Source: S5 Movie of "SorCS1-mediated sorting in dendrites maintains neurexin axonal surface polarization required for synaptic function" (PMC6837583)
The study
The authors ask how neurexin-1α (Nrxn1α), a synaptic adhesion protein, is transported to the surface of dendrites and axon in cultured cortical neurons. They use the RUSH system: a streptavidin-KDEL hook is designed to hold an SBP-EGFP-tagged reporter in the endoplasmic reticulum until added biotin releases it.

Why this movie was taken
It is a control for the release experiments. According to the text, no biotin was added. A live rat wild-type cortical neuron, 10 days in vitro, co-expresses the hook and SBP-EGFP-Nrxn1α. Single panel; EGFP fluorescence is shown in inverted grayscale, so darker means more reporter. The axon was identified by live staining for the axon initial segment protein Neurofascin (imaged separately) and is marked by a red "Axon" label in the first frame. Spinning-disk confocal, room temperature, one frame per second for 30 s; printed clock 00:00:00 to 00:00:30. Scale bar 20 µm.

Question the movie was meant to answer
Without biotin, how is the Nrxn1α reporter distributed in the cell, and do the labelled structures change position over 30 s?

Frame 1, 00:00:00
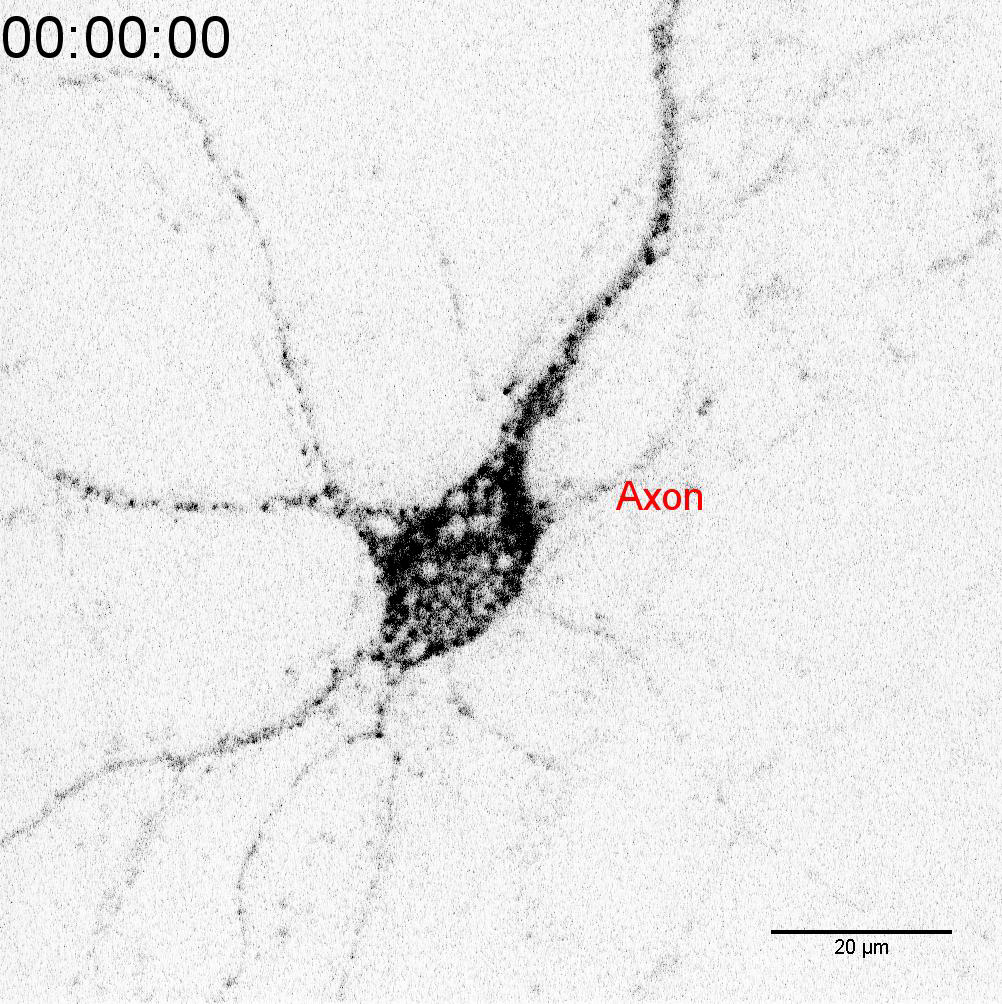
This cultured cortical neuron makes neurexin-1α in its endoplasmic reticulum, a continuous membrane network that fills the cell body and extends into dendrites and axon. Normally the protein would leave the ER, pass through the Golgi and travel in vesicles, moved by motors on microtubules, to the surface, where neurexins help organise synapses. Here the streptavidin-KDEL hook sits in the ER lumen and should bind the lumen-facing SBP tag, holding the membrane-spanning reporter in the ER membrane until biotin competes it off. With no biotin added, the control asks whether that hold works: trapped reporter should stay in place, whereas escaped reporter could appear in travelling carriers.

At the start, the reporter is concentrated in the cell body as a dense meshwork around small unlabelled spaces, probably other organelles excluded from the ER. It continues strongly into the thick dendrite and more weakly, in a grainy, beaded pattern, into the thinner ones. The process marked as axon carries only faint signal close to the soma. This somatodendritic pattern fits ER retention, though a single frame without an ER marker cannot prove it. The dendritic dots are ambiguous: they may be local ER thickenings or a few leaked vesicles or other organelles, and their mobility should help separate these.

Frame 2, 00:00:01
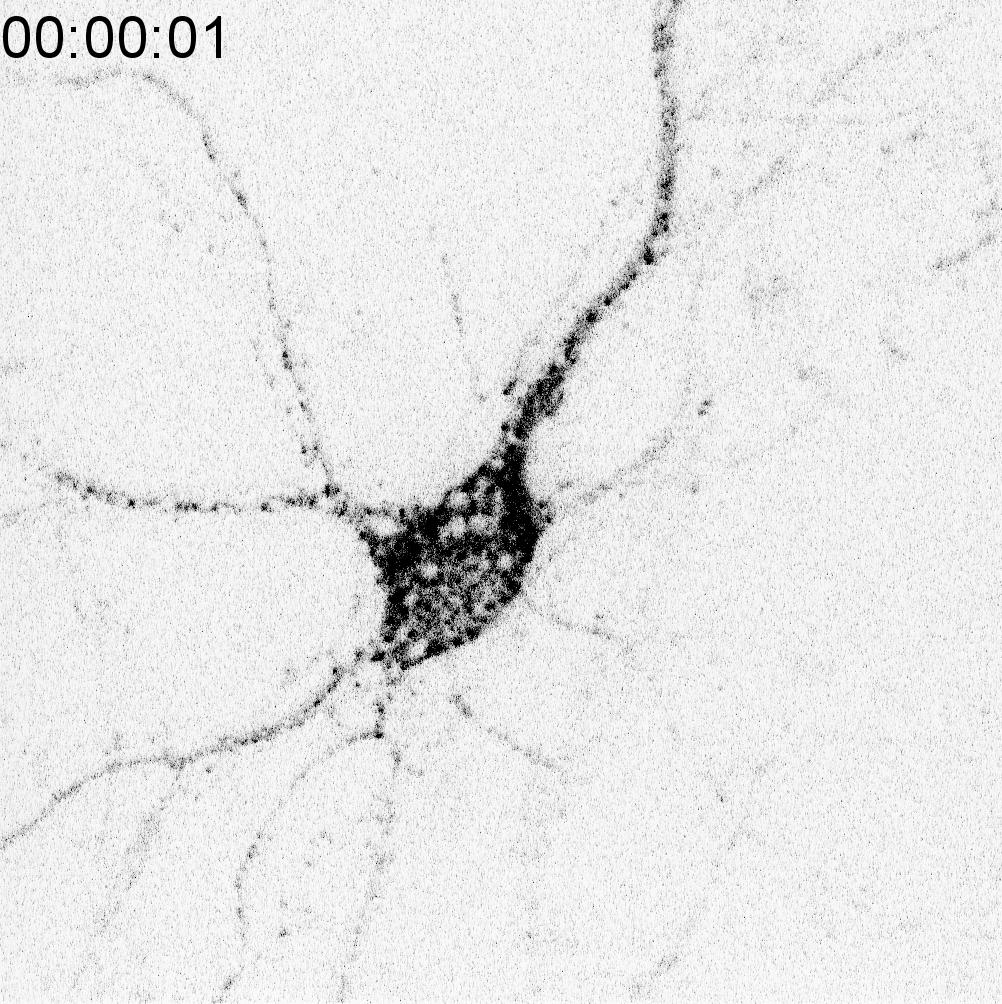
The reporter stays where it was over this first second, as expected if the hook is holding Nrxn1α in the ER. The soma keeps the same meshwork around the same unlabelled spaces, and the brighter beads along the thick dendrite and the thinner beaded ones hold their positions. Small differences in the faintest processes are within frame-to-frame noise.

In other neurons, motor-driven carriers often travel at around 1 µm/s, so a running vesicle would have shifted only about a micrometre here. The stationary beads therefore weigh slightly towards local ER thickenings, but paused vesicles or anchored organelles would look the same over so short a time. The proximal axon still carries only faint, patchy reporter, with no clear carrier entering it. A weak spot nearby cannot be called an arrival, because the label covered that place in the previous frame.

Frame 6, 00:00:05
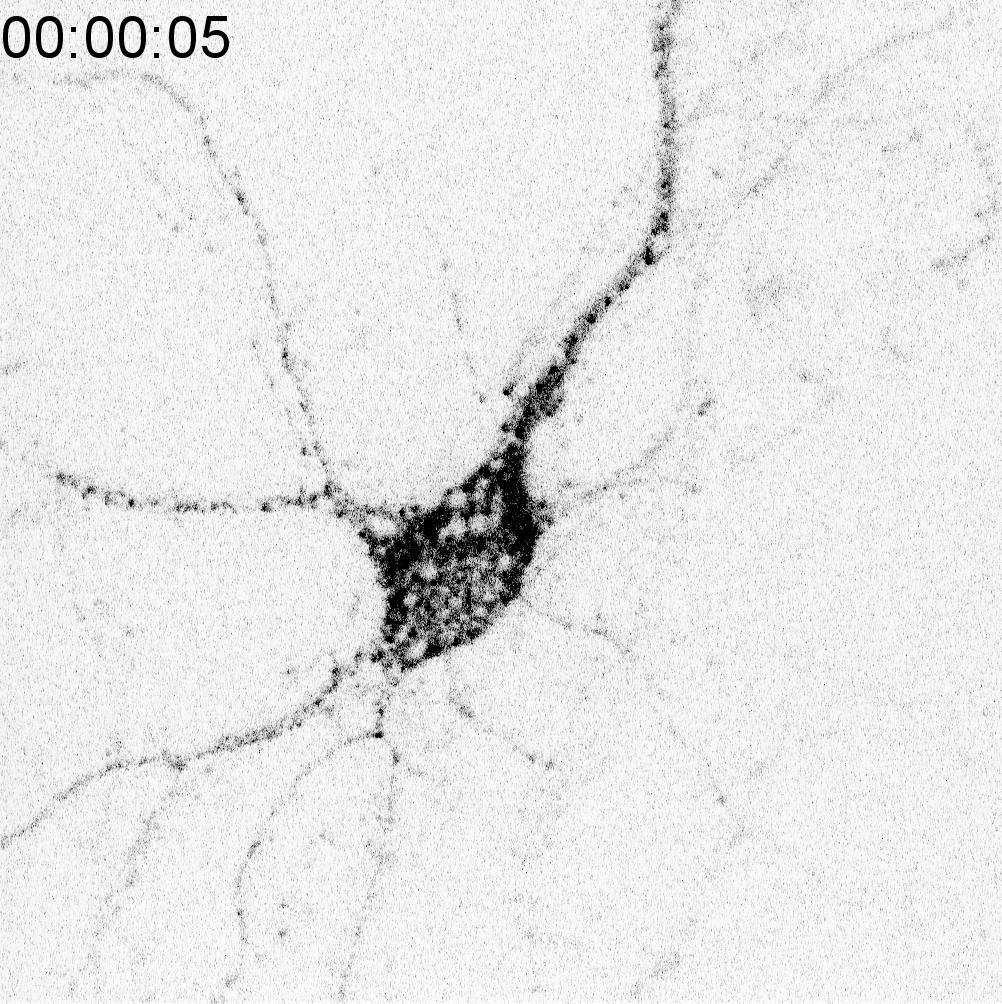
The neuron still holds neurexin-1α in place, and four more seconds make that evidence stronger. A carrier running steadily at about 1 µm/s would by now have moved several micrometres, although room temperature slows motors; in a sister neuron of this study, recorded after 22 min of biotin, carriers of the same reporter make runs of about 1 to 3 µm/s. Yet the distinct beads along the thick dendrite and the thin beaded dendrites keep their positions and order here. This argues against continuous transport of these structures, but they could still be paused or anchored organelles rather than ER thickenings, since many beads in the biotin-treated neuron also stay put.

In the soma, the larger unlabelled spaces persist while the fine mesh between them shifts slightly. ER tubules could be remodelling here, as they do in other living cells, but the shifts are close to the frame-to-frame noise. The faint axon shows no discrete carrier that can be followed.

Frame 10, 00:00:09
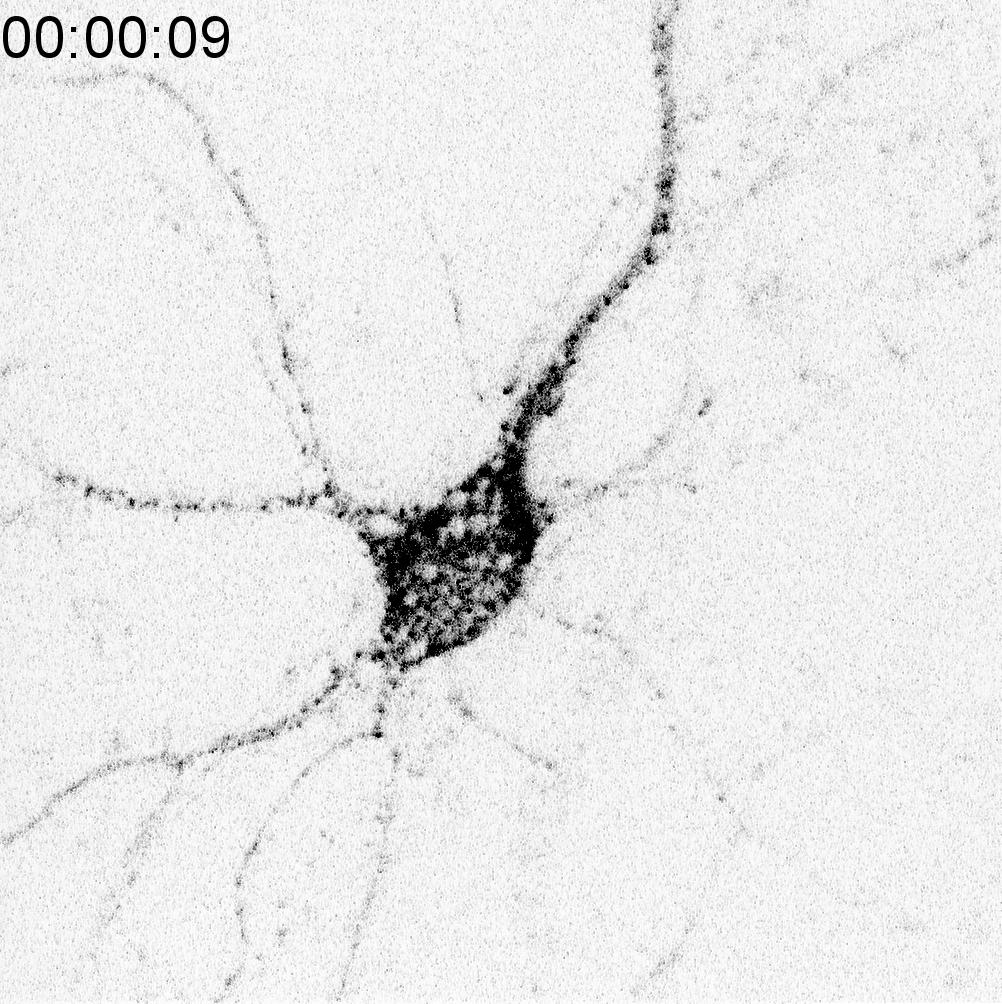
The neuron still shows no net export of neurexin-1α, and after nine seconds the hold looks stable rather than momentary. Beads at the bend of the thick dendrite and along the thinner beaded dendrites remain in place and in order in every frame, so steady directed runs are now unlikely for these structures. Long pauses or anchoring remain possible.

In the soma, the reporter still forms no compact, Golgi-like patch. Its absence suggests that no large pool had already escaped before recording, although the densest regions are nearly saturated and could hide a small one. It says little about ongoing release, because in a sister neuron given biotin the reporter takes tens of minutes, not seconds, to gather into such a patch. The larger unlabelled spaces persist, while the fine mesh changes only slightly, so ER remodelling remains unproven. Isolated dots and stretches of the faintest processes fade or reappear without a traceable path, which is better explained by noise or slight focus changes than by carriers.

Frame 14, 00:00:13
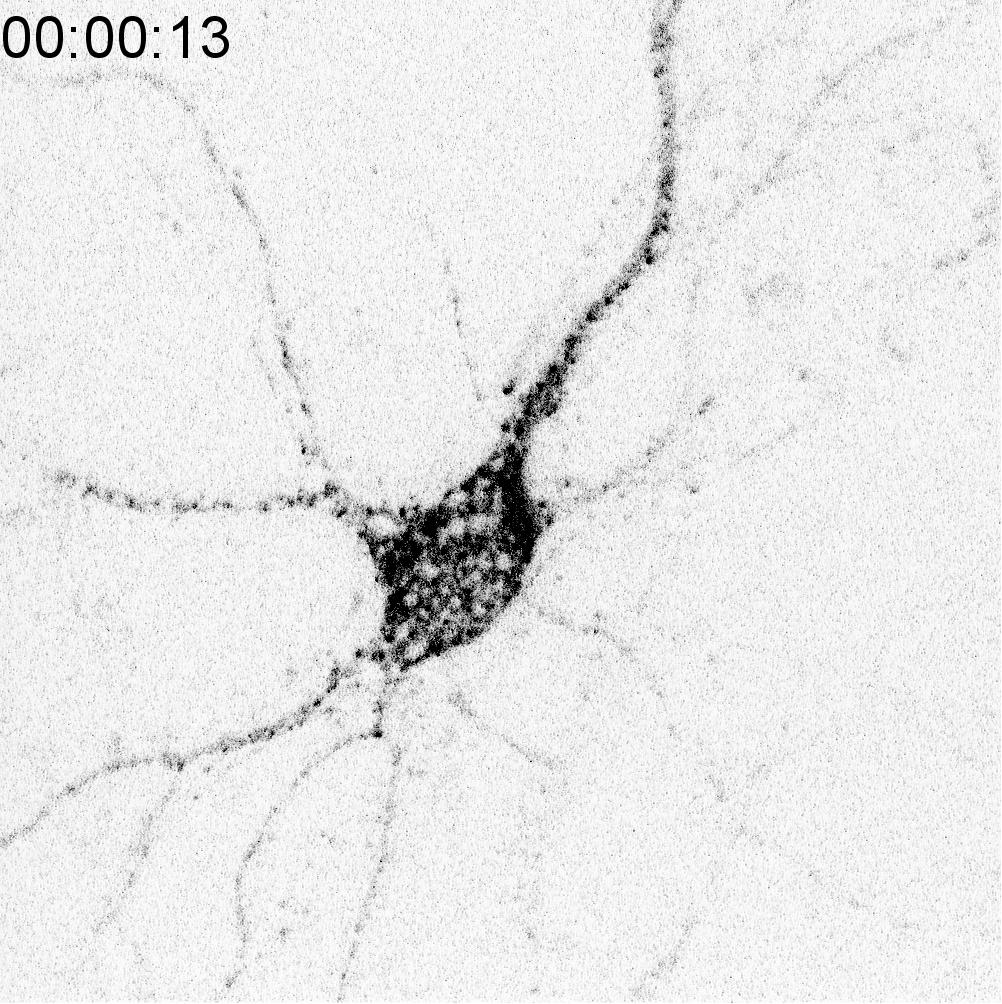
The neuron continues to hold neurexin-1α without visible net export, now for 13 s. The bead series along the thick dendrite and the thin beaded dendrites keep their places, as does a small isolated spot beside the base of the thick dendrite, which stays within about 0.2 µm. That spot could be ER entering a small protrusion, or a stationary organelle; its immobility gives no sign of active motor-driven transport, but does not identify it.

In the soma, the larger unlabelled spaces persist and the mesh between them is not measurably more open than before. Reporter signal in both soma and thick dendrite dips by 2 to 3% from 10 to 13 s. Because the two dip together and no process gains a matching amount, a small focus change or bleaching is a better explanation than export. The faint processes again brighten and fade without traceable movement, so they provide no evidence of carriers reaching the axon, though very dim ones could be missed.

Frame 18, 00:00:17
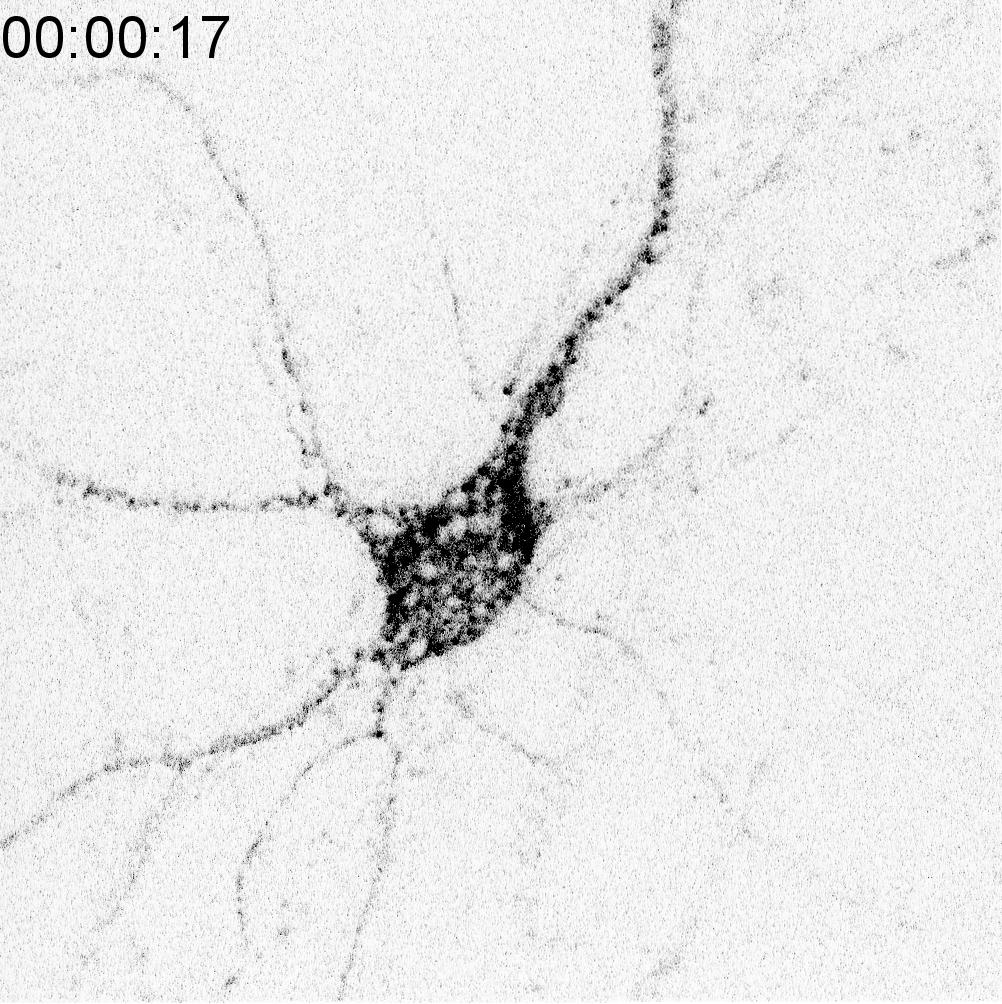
The neuron still holds neurexin-1α without visible net export at 17 s, while the ER itself probably makes small local rearrangements. In the soma, the larger unlabelled spaces persist, but the fine mesh between them gradually becomes less like its earlier pattern, more so than the dense ER around it. The mesh does not fill or open as a whole. ER tubules shifting through the imaged plane would produce such a drift, as could a slow change of focus. Soma signal is now about 3% below its starting level, a loss too small and too diffuse to read as export.

Near the base of one thin dendrite, the reporter lies in two strands with a narrow gap between them. The gap was there from the start; the fainter strand is now somewhat stronger, so it stands out better. Two neighbouring ER tubules or branches would fit, with no sign that they are newly separating. Beads elsewhere, including the isolated spot beside the thick dendrite, keep their positions, and no spot advances along the fine processes.

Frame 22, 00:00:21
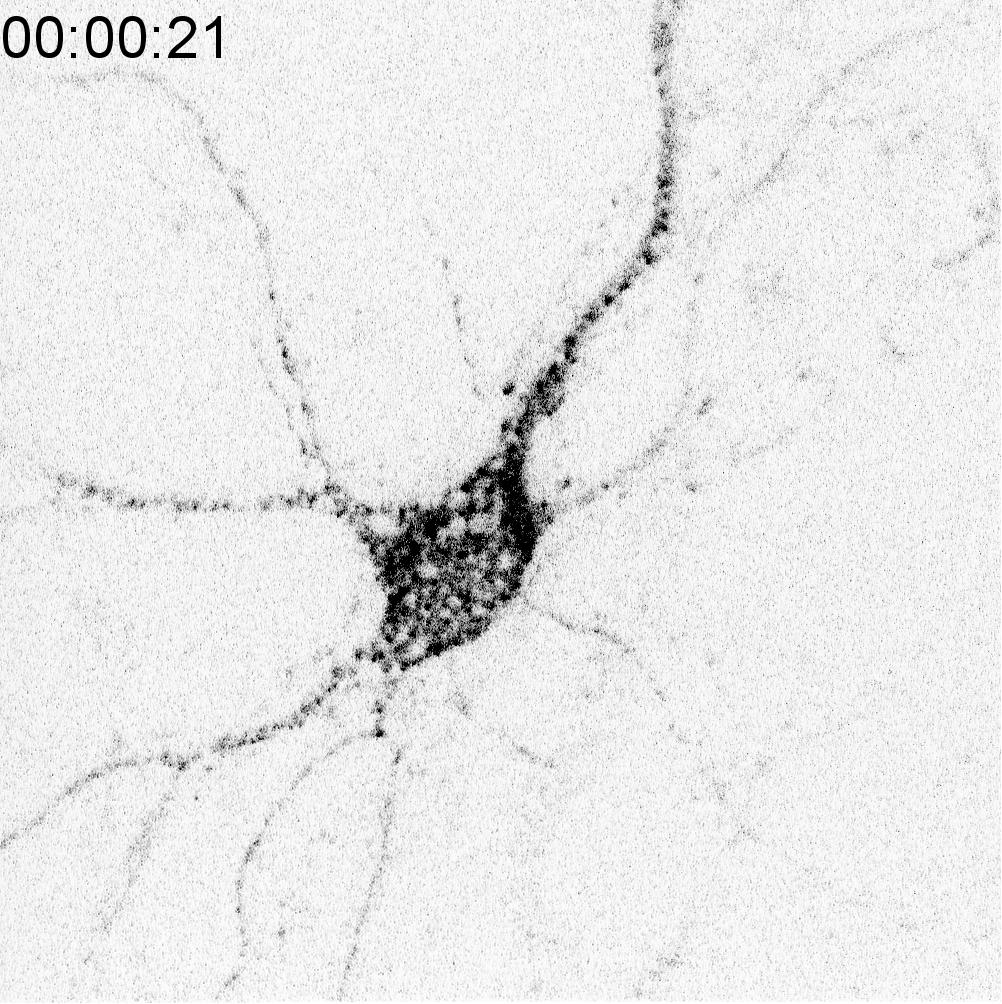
The neuron still keeps neurexin-1α in place at 21 s, with no net export. Beads along the thick dendrite and the thin beaded dendrites hold their order, as does the isolated spot beside the thick dendrite. That longer immobility further disfavours ordinary running carriers, although anchored organelles remain possible.

The ER's visible architecture is also conserved: the two strands at the base of the thin dendrite still flank their gap, and the unlabelled space at the soma's lower pole stays open at about 3 µm². The finer mesh continues its slow drift in pattern, which may be tubule remodelling.

A small spot beside the axon base has been brightening in place since early in the recording, with no approach path, while soma signal has fallen about 5% and the far beads of the dendrite on the opposite side have dimmed. Opposite trends on the two sides of the cell, without movement, are more like a slow tilt or shift of the imaged plane than redistribution of the reporter. The faint processes show no advancing carrier.

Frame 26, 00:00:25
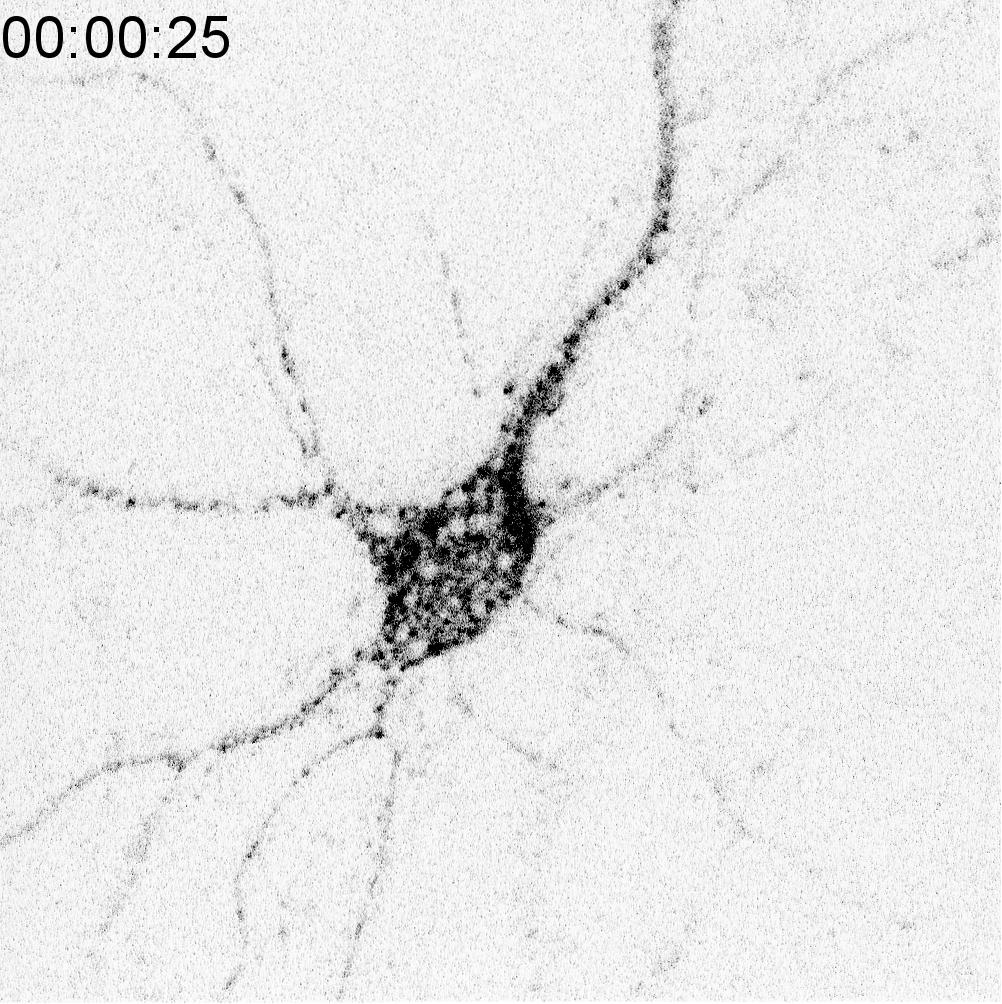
The neuron still holds neurexin-1α without visible net export at 25 s, and its larger ER landmarks do not change. The unlabelled space at the soma's lower pole stays open at a steady size, probably kept clear by an organelle that the ER wraps around, and the two strands at the base of the thin dendrite still flank their gap. The main beads and the isolated spot beside the thick dendrite stay in place, further weakening the case for running carriers.

The spot beside the axon base flickers but remains, and neither leaves nor moves along a path. Reporter becomes modestly clearer along one fine process leaving the lower soma and along the first part of the axon. No discrete spot advances along either, and the rise appears along much of their length rather than spreading out from the soma. Soma signal meanwhile reaches about 6 to 7% below its start. A slow focus shift bringing this side of the cell into the plane would explain these changes together; ER-held reporter spreading into the processes is possible but less likely.

